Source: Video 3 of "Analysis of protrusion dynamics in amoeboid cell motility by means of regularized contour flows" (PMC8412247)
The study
The authors develop software (AmoePy) that traces the outline of a moving cell, links successive outlines with virtual markers and measures local shape changes. They test it mainly on the social amoeba Dictyostelium discoideum.

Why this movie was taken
It is one of three example cells chosen to compare motility patterns. AX2 cells expressing Lifeact-mRFP (labels filamentous actin) were starved in buffer, transferred to a glass-bottom dish after 5 hours and imaged by confocal microscopy, one image per second; the video plays at tenfold speed. Left: the cell (fluorescence in a green colour scale; which shade means more signal is not stated) with its outline, in µm coordinates (top) and zoomed (bottom). Red marks area gain, blue area loss; grey is the area covered by the whole track; θ labels mark contour positions. Right: kymographs (contour position against time) of local dispersion (local stretching rate of markers), local motion (µm/s) and curvature (orange convex, green concave). The black vertical line is the current time; data to its right are still to come.

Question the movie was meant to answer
Where and when does the outline of this cell expand or retract, and how do its shape and position change over time?

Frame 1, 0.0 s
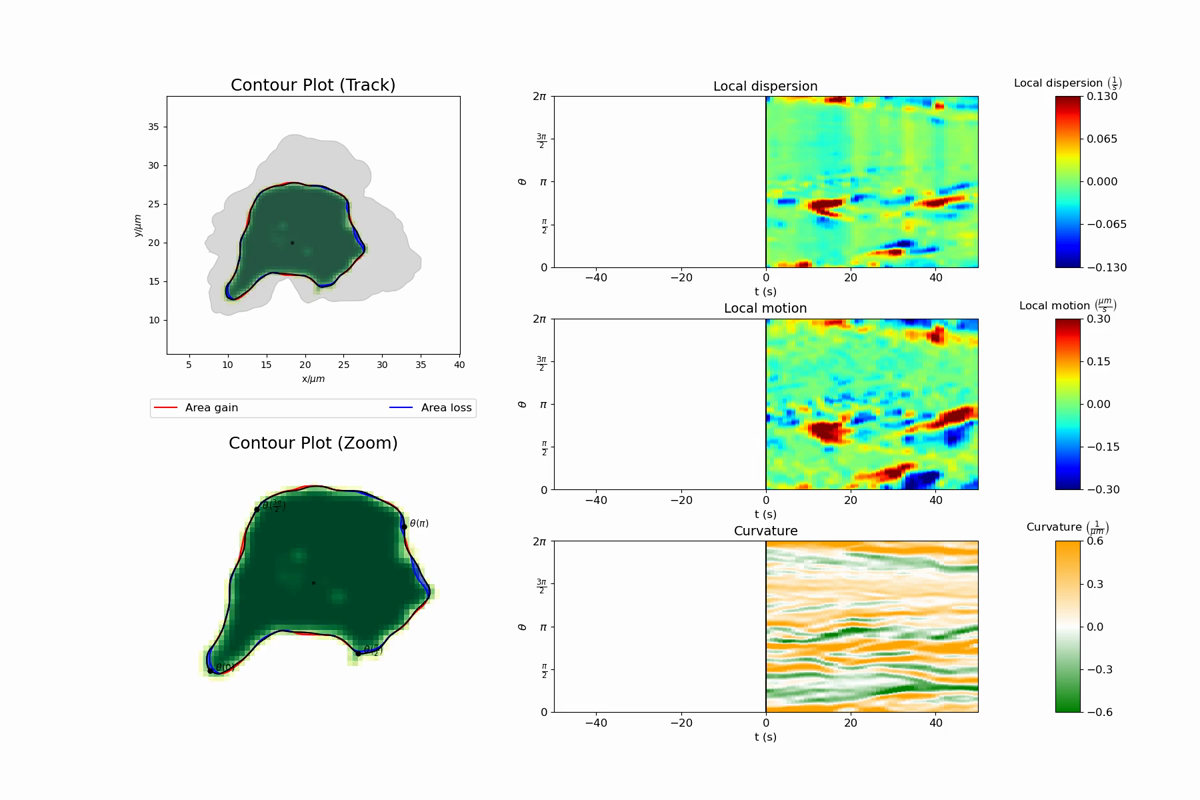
A single Dictyostelium amoeba, starved for about five hours, is crawling on glass. In this species, starvation switches on the cAMP-signalling programme that leads to aggregation, and cells become more motile and more polarised. From other work, Ras and PI3K activity drive Arp2/3-branched actin to push pseudopods outward, while myosin II contracts the cortex at the rear and sides. The cell moves when protrusion, adhesion and retraction are coordinated. This movie probes where the membrane advances or withdraws and whether those sites persist, compete or relocate; it measures the mechanical outcome, not the signals behind it.

At this moment the cell has no dominant front. It is about 18 µm wide, with one long tapered arm at θ(0), shorter corners near θ(π/2) and between there and θ(π), and a broad, smooth convex side around θ(3π/2). Thin slivers of loss at the arm's tip and beside the pointed corner suggest these projections are slightly retracting, while the gains elsewhere are slight. The concave edges between projections probably reflect cortex under tension between adhesion sites. Lifeact-mRFP signal looks almost uniform inside the outline, and the shade scale is undefined, so actin-rich fronts cannot be picked out, nor the few interior spots identified.

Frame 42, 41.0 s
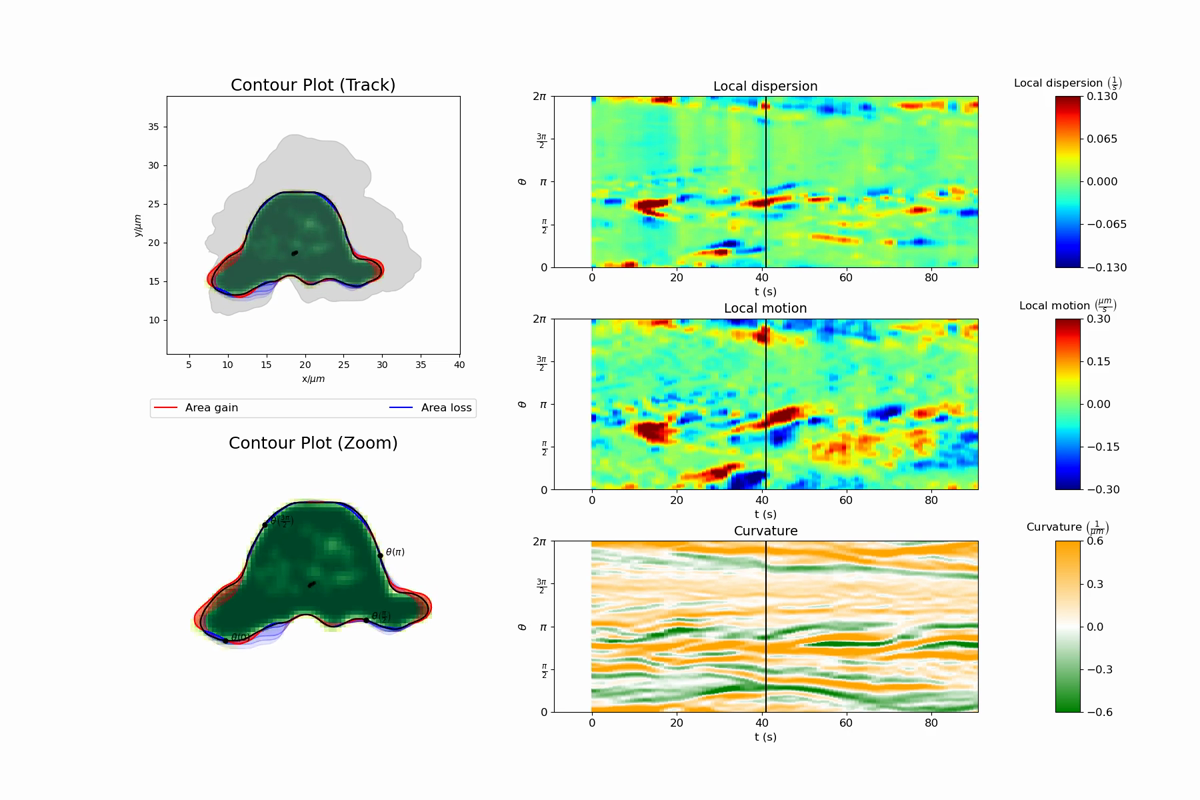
The cell is now pushing out two opposing pseudopods at once, and neither has won, so its body lengthens sideways rather than travels. At about 10–18 s the contour between θ(π/2) and θ(π) shoots out by about 2.5–3 µm, at roughly 0.3 µm/s or more (the scale saturates), and strong positive dispersion there shows the outline stretching locally. The old arm at θ(0) lengthens by about 2 µm over almost the same seconds, so both ends grow together at first and the spread outline gains roughly a tenth in area. The notch near θ(π) deepens and then fills in as the new pseudopod stalls and partly withdraws. Activity then concentrates on the θ(0) arm, which broadens along its inner edge at about 20–33 s. That edge and the underside then retract while the arm's outer side advances and the opposite pseudopod restarts.

The span has grown from about 18 to 22 µm, but the centroid has moved only 1–2 µm. The smooth side at θ(3π/2) recedes slightly, behaving like a quiet, perhaps myosin-braced cortex. Probably two actin-polymerising fronts compete for limited regulators, with membrane tension possibly coupling them; because they first grew in parallel, any mutual inhibition was not immediate, and the outline cannot identify it.

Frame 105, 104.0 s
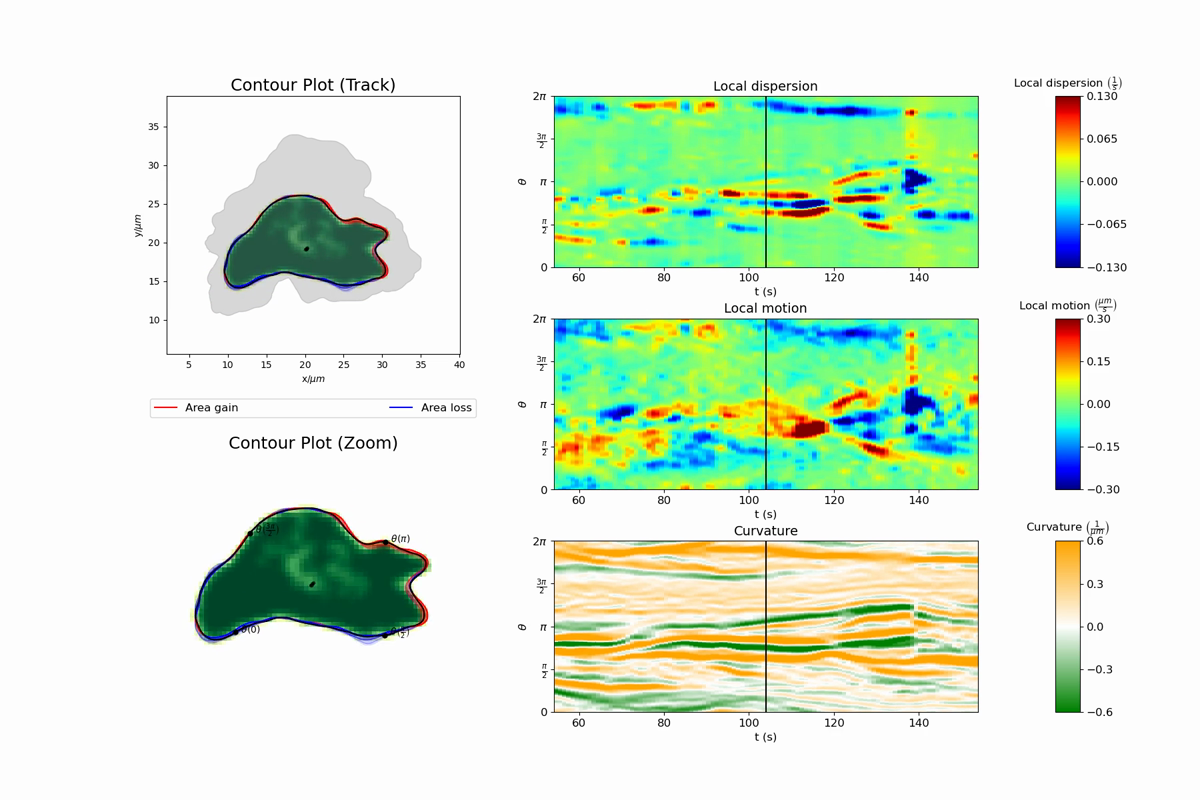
The cell is resolving the contest from the previous note: the θ(0) arm gives way and the opposite end becomes the leading side, though it splits. By about 50 s that end had swung its advance onto its θ(π)-facing edge while its old tip retracted. The θ(0) arm then shortened by about 3 µm up to 75 s, but recovered more than 1 µm between about 80 and 102 s before losing ground again, so it did not yield in one step. A slower, broader push (about 0.1–0.2 µm/s) filled the underside near θ(π/2) at 52–75 s, then withdrew. The θ(π) shoulder fell back near 70 s and re-advanced from about 76 s, leaving two lobes around a persistent concave notch.

Both lobes now gain area while the underside and θ(0) end lose it, yet the centroid has moved only about 1.5 µm. In other Dictyostelium work, starved cells make most new pseudopods by splitting existing ones (PMC2668753); here the notch is probably a stalled or adhered stretch between two actin-driven fronts. If darker means more Lifeact, as the pale surroundings suggest, the shifting pale interior patches are probably actin-poor organelles.

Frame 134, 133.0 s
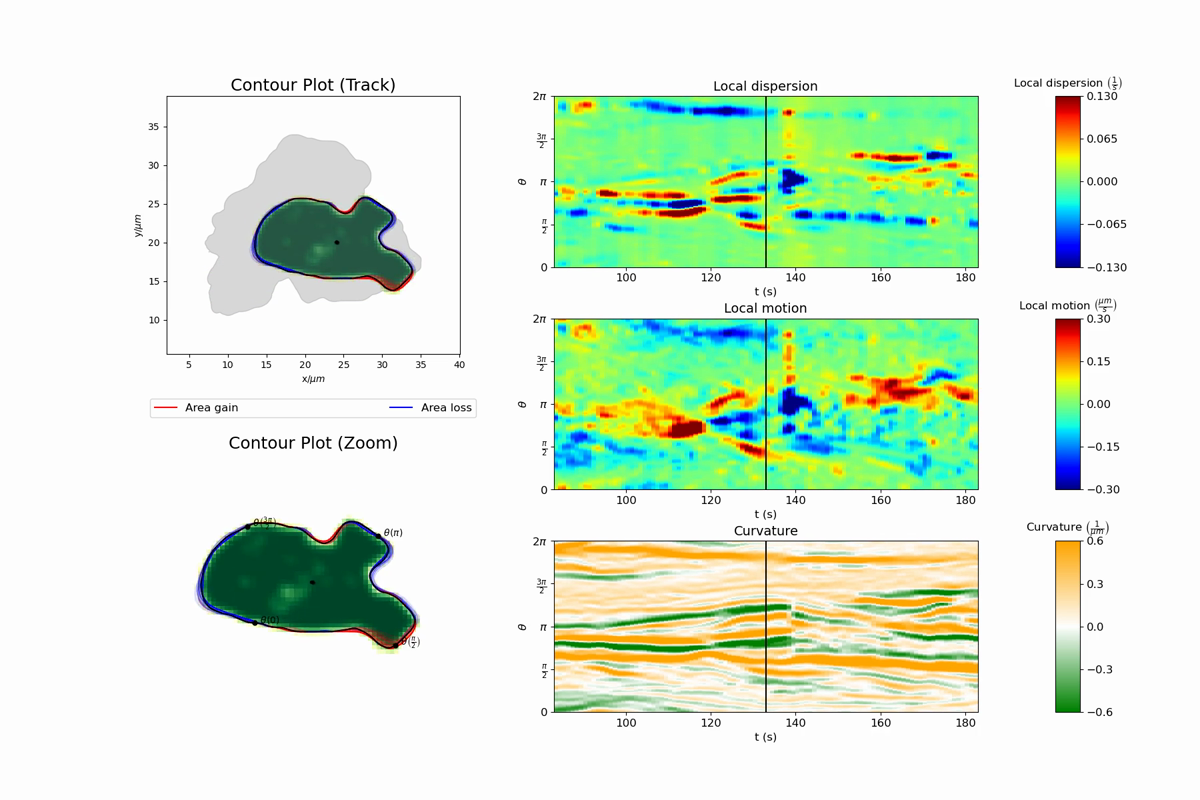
The cell has now polarised and is travelling: the split end pulls ahead while the old θ(0) arm becomes a rounded, retracting rear. The centroid moves about 4 µm in 29 s, more than in the whole preceding 104 s. First the notch between the lobes surges outward, exceeding 0.3 µm/s at about 110–119 s, until it nearly fills. This weakens my earlier suggestion of a firmly adhered stretch; probably new actin polymerisation restarted there.

The fused front does not last. From about 120 s its middle withdraws and the notch reopens, while the θ(π) lobe pushes outward first and the θ(π/2) lobe follows, diverging into a fork. Local inhibition or actin depletion after the burst could leave growth only at its flanks, though tension from the spreading lobes could also pull the middle in.

The rear meanwhile retracts steadily by about 4 µm. Persistent negative dispersion there shows the contour shortening, consistent with, but not proof of, myosin II contraction.

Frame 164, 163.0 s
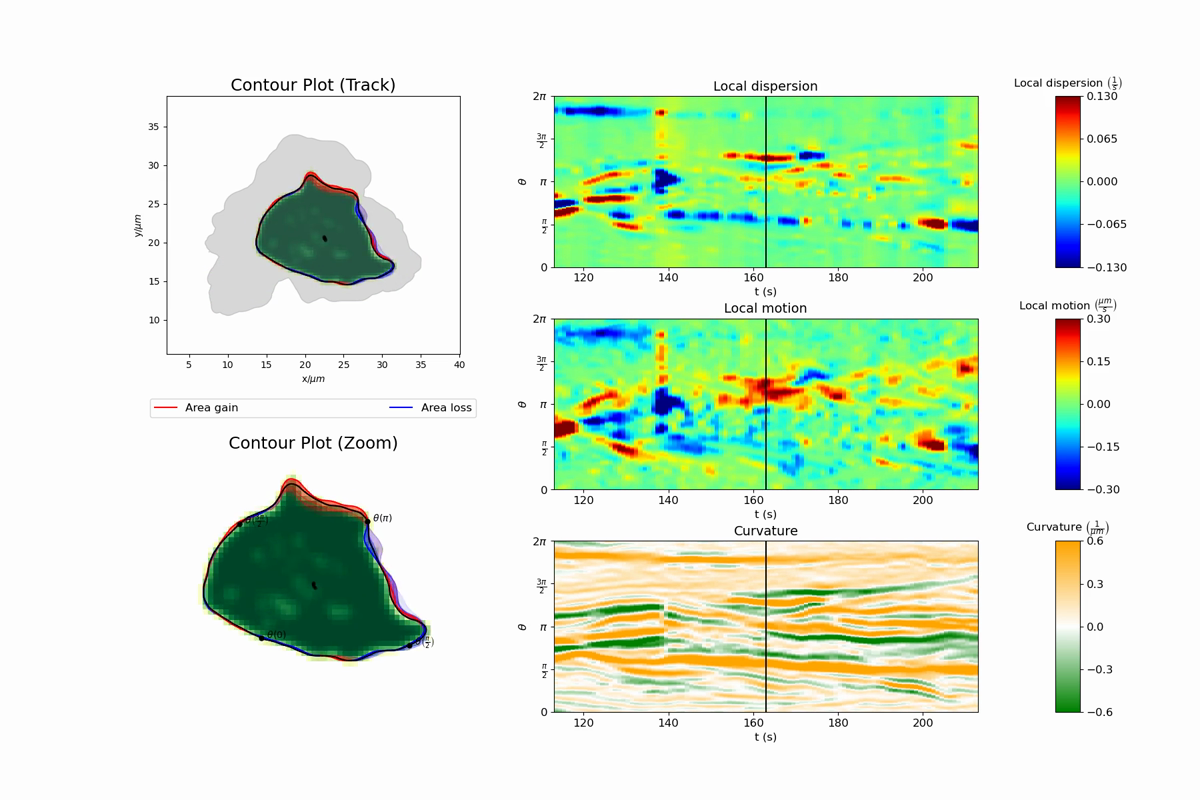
The cell gives up the direction it had just chosen: it collapses one branch of its fork and starts a new front on its flank, so the polarity I described at 133 s was short-lived. The θ(π) lobe begins to disappear in a single second at 138–139 s, well beyond the motion scale, and is gone by about 143 s. In that same second the rear and the θ(3π/2) side bulge outward by about half a micrometre; the outline gains about 8 µm² there and loses about 11 µm² at the front. Probably the lobe's adhesion failed and cortical tension pulled it in, pushing cytoplasm back; but so abrupt a break, nearly four times the usual change between frames, could also reflect missed frames or a focus change. In other starved cells, a fork with two equal branches is a minority form of splitting, and one branch eventually retracts (PMC2668753).

The θ(π/2) lobe then shrinks more slowly to a blunt corner, and the rear stops retracting. From about 152 s a new pseudopod grows between θ(π) and θ(3π/2), on formerly smooth cortex, reaching about 0.3 µm/s locally and extending roughly 2 µm. That cortex was therefore quiet only for a time. Losing the fork perhaps freed actin regulators or relaxed tension. The centroid has moved back about 1.5 µm, so the cell is reorienting, not advancing.

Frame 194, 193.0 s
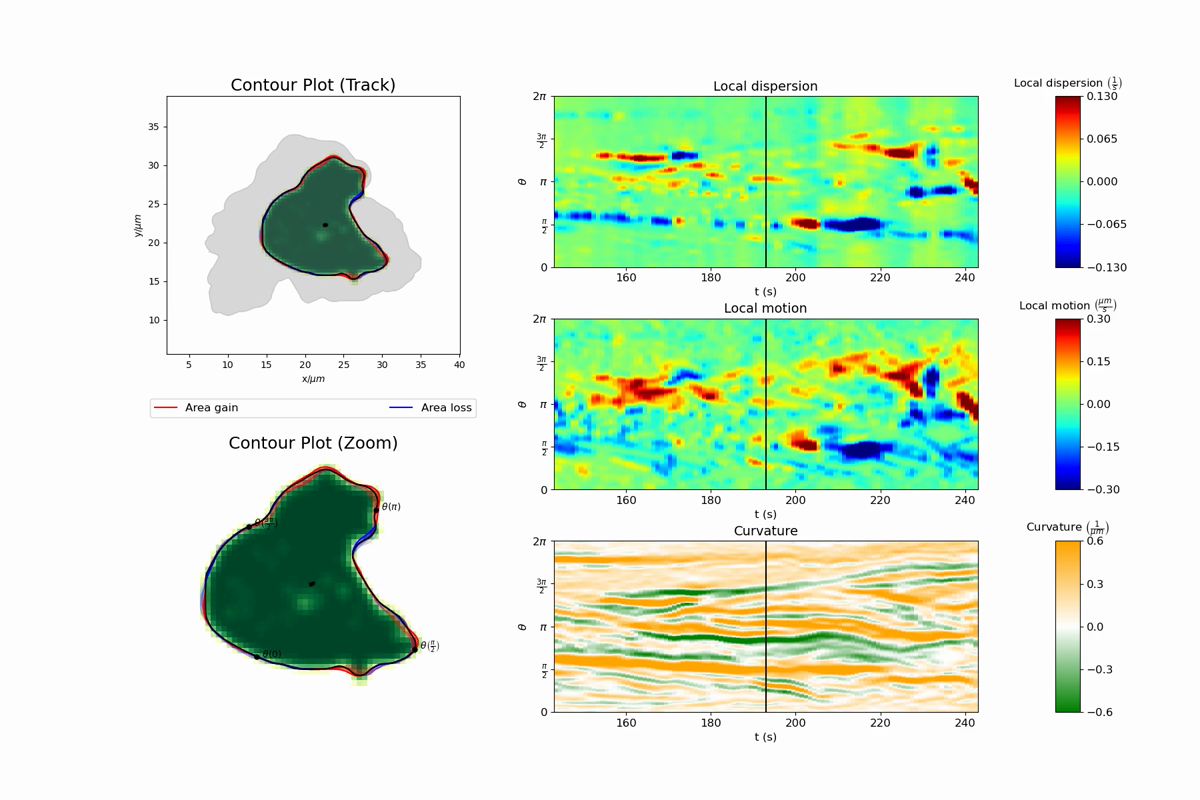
The cell consolidates the new flank pseudopod into its leading lobe, but by trading one tip for another. Until about 168 s the pseudopod's tip sharpens into a narrow spike while the broad edge beside it also advances. The spike then withdraws within about 8 s, and its positive dispersion turns negative as that contour shortens. Advance passes to the neighbouring edge toward θ(π), fast (about 0.3 µm/s) near 173–182 s, then much slower.

The spike was perhaps filopodium-like or poorly attached, while a broader actin network probably kept pushing beside it; adhesion and actin type are not resolved here.

The concave stretch between this lobe and the θ(π/2) corner deepens as the lobe advances and the notch itself recedes, as expected of cortex under tension between two projections. The underside has withdrawn by about 1–1.5 µm and the centroid has followed the lobe by nearly 2 µm, so reorientation is now becoming modest travel. The θ(π/2) corner persists, however, and a small bump has just appeared on the underside near it.

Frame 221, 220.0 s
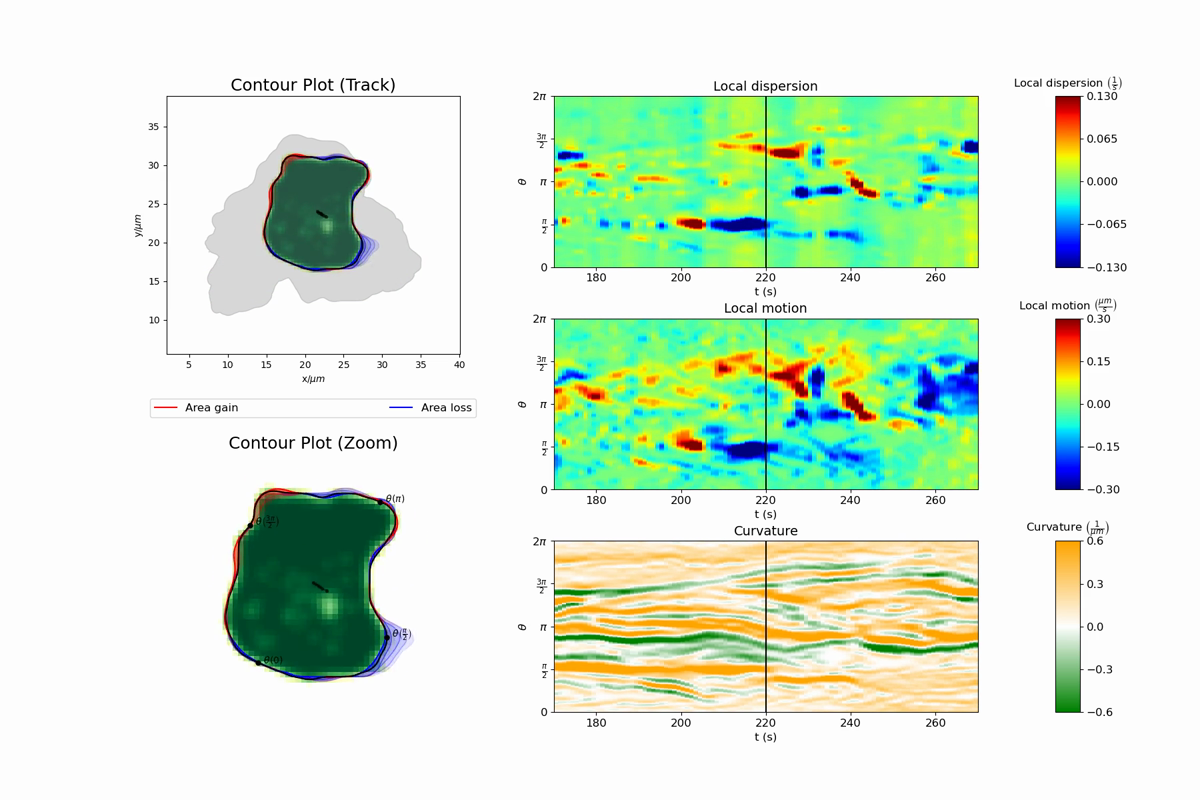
The cell briefly reinvests in the old θ(π/2) corner, then abandons it and shifts its advance toward θ(3π/2). The underside bump shrinks away by about 206-208 s without becoming a pseudopod. At about 199-205 s, the corner shoots out roughly 3 µm, averaging about 0.5 µm/s and briefly nearing 0.9 µm/s, and narrows as its sides withdraw. After a pause of a few seconds it reverses and loses about 5 µm by 220 s. That withdrawal starts slowly and peaks at about 215-217 s, at a speed similar to the fastest growth. Strongly negative dispersion shows this contour shortening. Probably actin growth there stopped or adhesion failed, and cortical tension, perhaps myosin II-driven, pulled the arm in; the delayed, accelerating withdrawal would fit an attachment that held for several seconds and then let go.

From about 208 s the flank near θ(3π/2) pushes out into a squarish shoulder. Its start so close to the arm's reversal fits displaced cytoplasm, released tension or freed actin regulators; the outline cannot separate these. As the arm withdraws, the deep notch becomes shallow and the cell more compact. The centroid has moved about 2 µm toward the shoulder, so the cell is shifting its front again, with the former arm becoming its rear.

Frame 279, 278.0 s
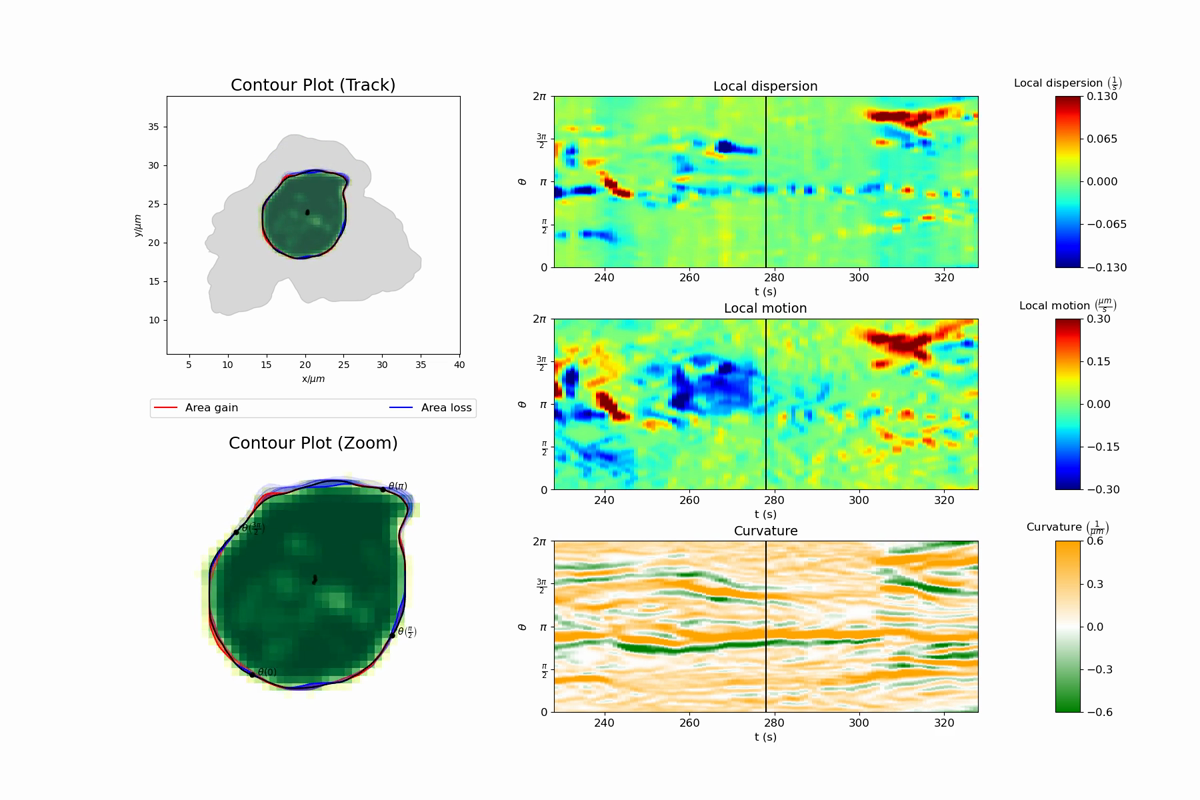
The cell now completes one more advance, then gives up its fronts and rounds up. Until about 230 s the shoulder between θ(π) and θ(3π/2) pushes out beyond 0.3 µm/s, while the former θ(π) lobe and the θ(π/2) side withdraw, supporting that side as the rear. After a brief recoil near 232 s, protrusion sweeps along the front toward and past θ(π) at about 238-245 s, leaving a pointed corner. Such lateral movement suggests a travelling zone of actin assembly, though Lifeact does not resolve it.

After a short pause, the whole front pulls back from about 255 to 275 s, and the θ(3π/2) corner collapses last, with strongly negative dispersion. Other edges barely advance, so the outlined area falls by perhaps a third or more from 220 s; the cell has probably thickened, or left the focal plane in part. Loss of front actin or adhesion under cortical tension could explain this. Dictyostelium also rounds up after cAMP stimulation, but no stimulus is shown. The cell is now nearly motionless, about 11 µm across, with only a small corner near θ(π).

